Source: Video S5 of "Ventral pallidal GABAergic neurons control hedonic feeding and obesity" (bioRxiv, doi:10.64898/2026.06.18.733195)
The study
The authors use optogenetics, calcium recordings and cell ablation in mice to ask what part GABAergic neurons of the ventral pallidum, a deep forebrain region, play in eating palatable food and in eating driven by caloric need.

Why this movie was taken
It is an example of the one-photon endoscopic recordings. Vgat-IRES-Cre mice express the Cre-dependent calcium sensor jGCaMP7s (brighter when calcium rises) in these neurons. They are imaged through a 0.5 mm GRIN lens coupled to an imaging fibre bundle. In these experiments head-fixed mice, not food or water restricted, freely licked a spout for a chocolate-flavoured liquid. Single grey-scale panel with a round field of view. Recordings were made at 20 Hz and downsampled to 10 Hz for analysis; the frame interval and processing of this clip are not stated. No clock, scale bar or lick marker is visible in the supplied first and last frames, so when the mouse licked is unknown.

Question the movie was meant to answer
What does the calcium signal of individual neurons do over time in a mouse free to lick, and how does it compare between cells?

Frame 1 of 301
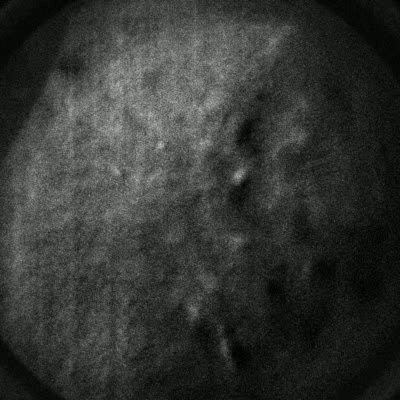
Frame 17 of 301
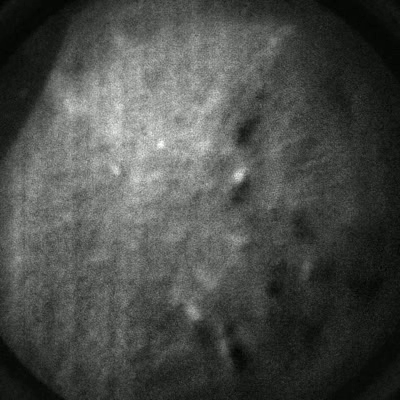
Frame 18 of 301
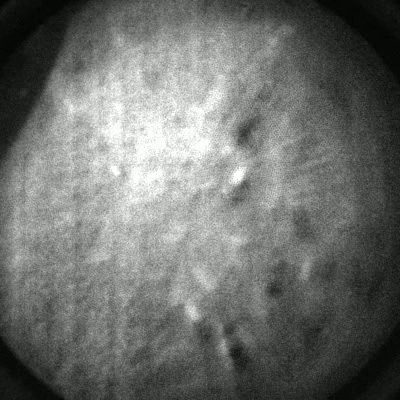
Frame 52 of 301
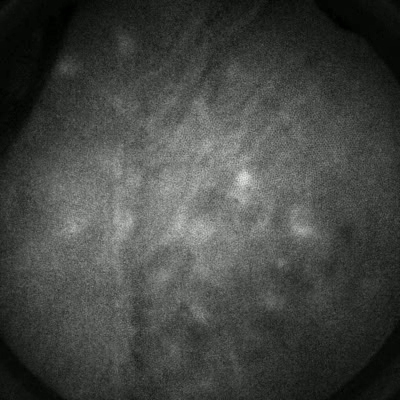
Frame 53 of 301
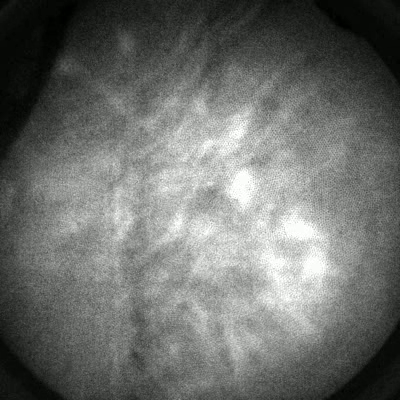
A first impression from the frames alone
One lower-right site swings between the darkest spot and the brightest cell, and misses several population surges. Seen: a compact dark spot in frames 1-26 stays dark while the haze surges at frame 18. The same place, within a few micrometre-scale offsets that cannot be calibrated here, holds a bright spot in frames 86-103. It is dark again by about frame 121 and in frames 155-226, including during the surges at 166 and 226. It is bright at 237-249, dark at 258-266, and one of the brightest cells at 275. The notes treated the dark spots and this cell separately. Inference: if a mean or slow background was subtracted, a dark spot can be a cell below its own average. This would then be a two-state neuron, low during most shared surges and active after the surge (235) or with a local one (273-274). Inhibition by neighbouring GABAergic cells or by the accumbens while others fire is possible. Alternatives are a vessel or focus change, or two different cells sharing this site.

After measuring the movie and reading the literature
A "dark-to-bright" neuron is mostly a motion ghost
In one recording, a spot that seems to flip between the darkest mark and one of the brightest nerve cells is probably two things: a dark mark that stays put in the picture, most likely left by image processing, and a real, on-and-off cell about 7 pixels away that shifts onto it when the tissue moves.

A neuron that falls to the darkest point while its neighbours surge, then becomes one of the brightest, would hint at strong local inhibition. For this one site in one movie, the better reading is a motion-related artefact next to an ordinary, intermittently active cell. Two decisive tests, raw frames and lick times, cannot be run.

Seen: the dark spot at about (274,290) is below its surroundings in 127 of 127 quiet-epoch frames and darker than all 248 random sites. The bright spot is at about (267,291) in frames 68-104 and 240-248, 7 px to the left. They are not one footprint.

Seen: the tissue shifts by about 10-13 px between two positions. Of 40 bright spots in the undisplaced image, 34 reappear at the shifted place in each of two displaced epochs, against 7 and 1 at the unshifted place. The bright spot follows the tissue (80 frames, slope 0.75). The dark one does not (154 frames, slope -0.28), though only 10 dark frames are displaced, nearly all from frames 29-37. A masked local match confirms that this area was displaced then, moderately (cc 0.46).

Seen across the field: of 41 dark spots, 32-34 turn bright in each of three displaced epochs, and only 4-5 in two undisplaced epochs, although the epochs are interleaved in time. Inferred: a baseline that included cells at the displaced position was removed, leaving ghosts. Three results weaken this. Baseline subtraction alone can invert images without motion. Dark spots in frames 1-15 lack the predicted one-sided bright partner (29 of 51 against 30 of 51), and in later frames the side preference is modest (33 against 28 of 41). And this site stayed dark in frames 29-37 when most others had inverted. I read that as the cell being off; a speck on the fibre is an alternative.

What survives: in tissue coordinates the cell is off in 5 of 5 surge windows measured, on at 235-249, near neutral at 253-271 and on from 274. Position changed little at the last rise, so motion alone does not explain it. But all three clear onsets coincide with movement, and a focus change is possible. Inhibition, bistability and a post-surge role are untested.

The source paper reports 168 inhibited and 42 unmodulated of 339 neurons, shown again in Supplemental Figure 6, and earlier imaging found increased and decreased VP GABA cells. A cell that skips surges is expected. Minian warns of related registration problems. The remaining lesson is a caution about reading dark spots in this clip; whether published traces were affected cannot be told.

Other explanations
Probabilities overlap.
(a) One neuron below its own mean during surges (first reader): about 10%. For: site dark in 127 of 127 frames; it stays dark in displaced frames 29-37. Against: dark and bright footprints are 7 px apart in position A; in A the cell's own pixel is only mildly low (-10 against -25).
(b) Vessel, or debris on the fibre, as a constant dark mark: about 15%. For: depth scales with background (r -0.84), a dark line runs nearby, and a camera-fixed speck explains the 29-37 exception without needing the cell to be off. Against: 40 of 42 similar spots turn bright in B, which specks would not; this does not settle the single site.
(c) Two neighbouring cells: about 15%. For: the late soma shows a process and a second blob not seen at 86-104. Against: masked local matching puts frames 240-248 at -12 px relative to 274-301 (cc 0.46), close to the spot's own -9 px.
(d) Movement or focus only, no activity change: about 10%. For: 3 of 3 clear onsets coincide with movement. Against: the fade within position A (frames 97 to 125) and the rise between 253-271 and 274-278 with little shift; a focus change is not excluded.

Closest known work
Nearest opened on the artefact: PMC9205633 (Minian; opened by passages). Same: one-photon imaging, brain motion and fixed dirt ('anchoring artifacts') upset registration, and sparse activity can give false shifts. Differs: those passages do not describe baseline ghosts that look like inhibited cells.
Nearest opened on biology: PMC7045305 (opened by passages). Same: GRIN-lens single-cell imaging of ventral pallidal GABA neurons, with increased and decreased cells. Differs: cocaine seeking, no such site.
The source preprint (opened by passages): same experiment, heterogeneous cells.
Seen only as search openings: PMC9265215 (field shake in head-mounted imaging), PMC11794971 (VP GABA neurons and consumption).
Left as new: only a local caution about this one clip, not a biological finding.

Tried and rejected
A fixed-pixel trace reproduces the two-state swing but mixes tissue positions. Chained registration was replaced by separate A and B templates that exclude the site. Zero-lag anticorrelation, and by itself the 40-of-42 count, were dropped as proof of motion because mean subtraction alone can produce them. The dark-partner test is only weakly one-sided, and negative for frames 1-15. Fine-texture and aperture tests were inconclusive. Noise against intensity could not recover raw brightness. Surge correlation was not read as inhibition because dark depth scales with background anyway.

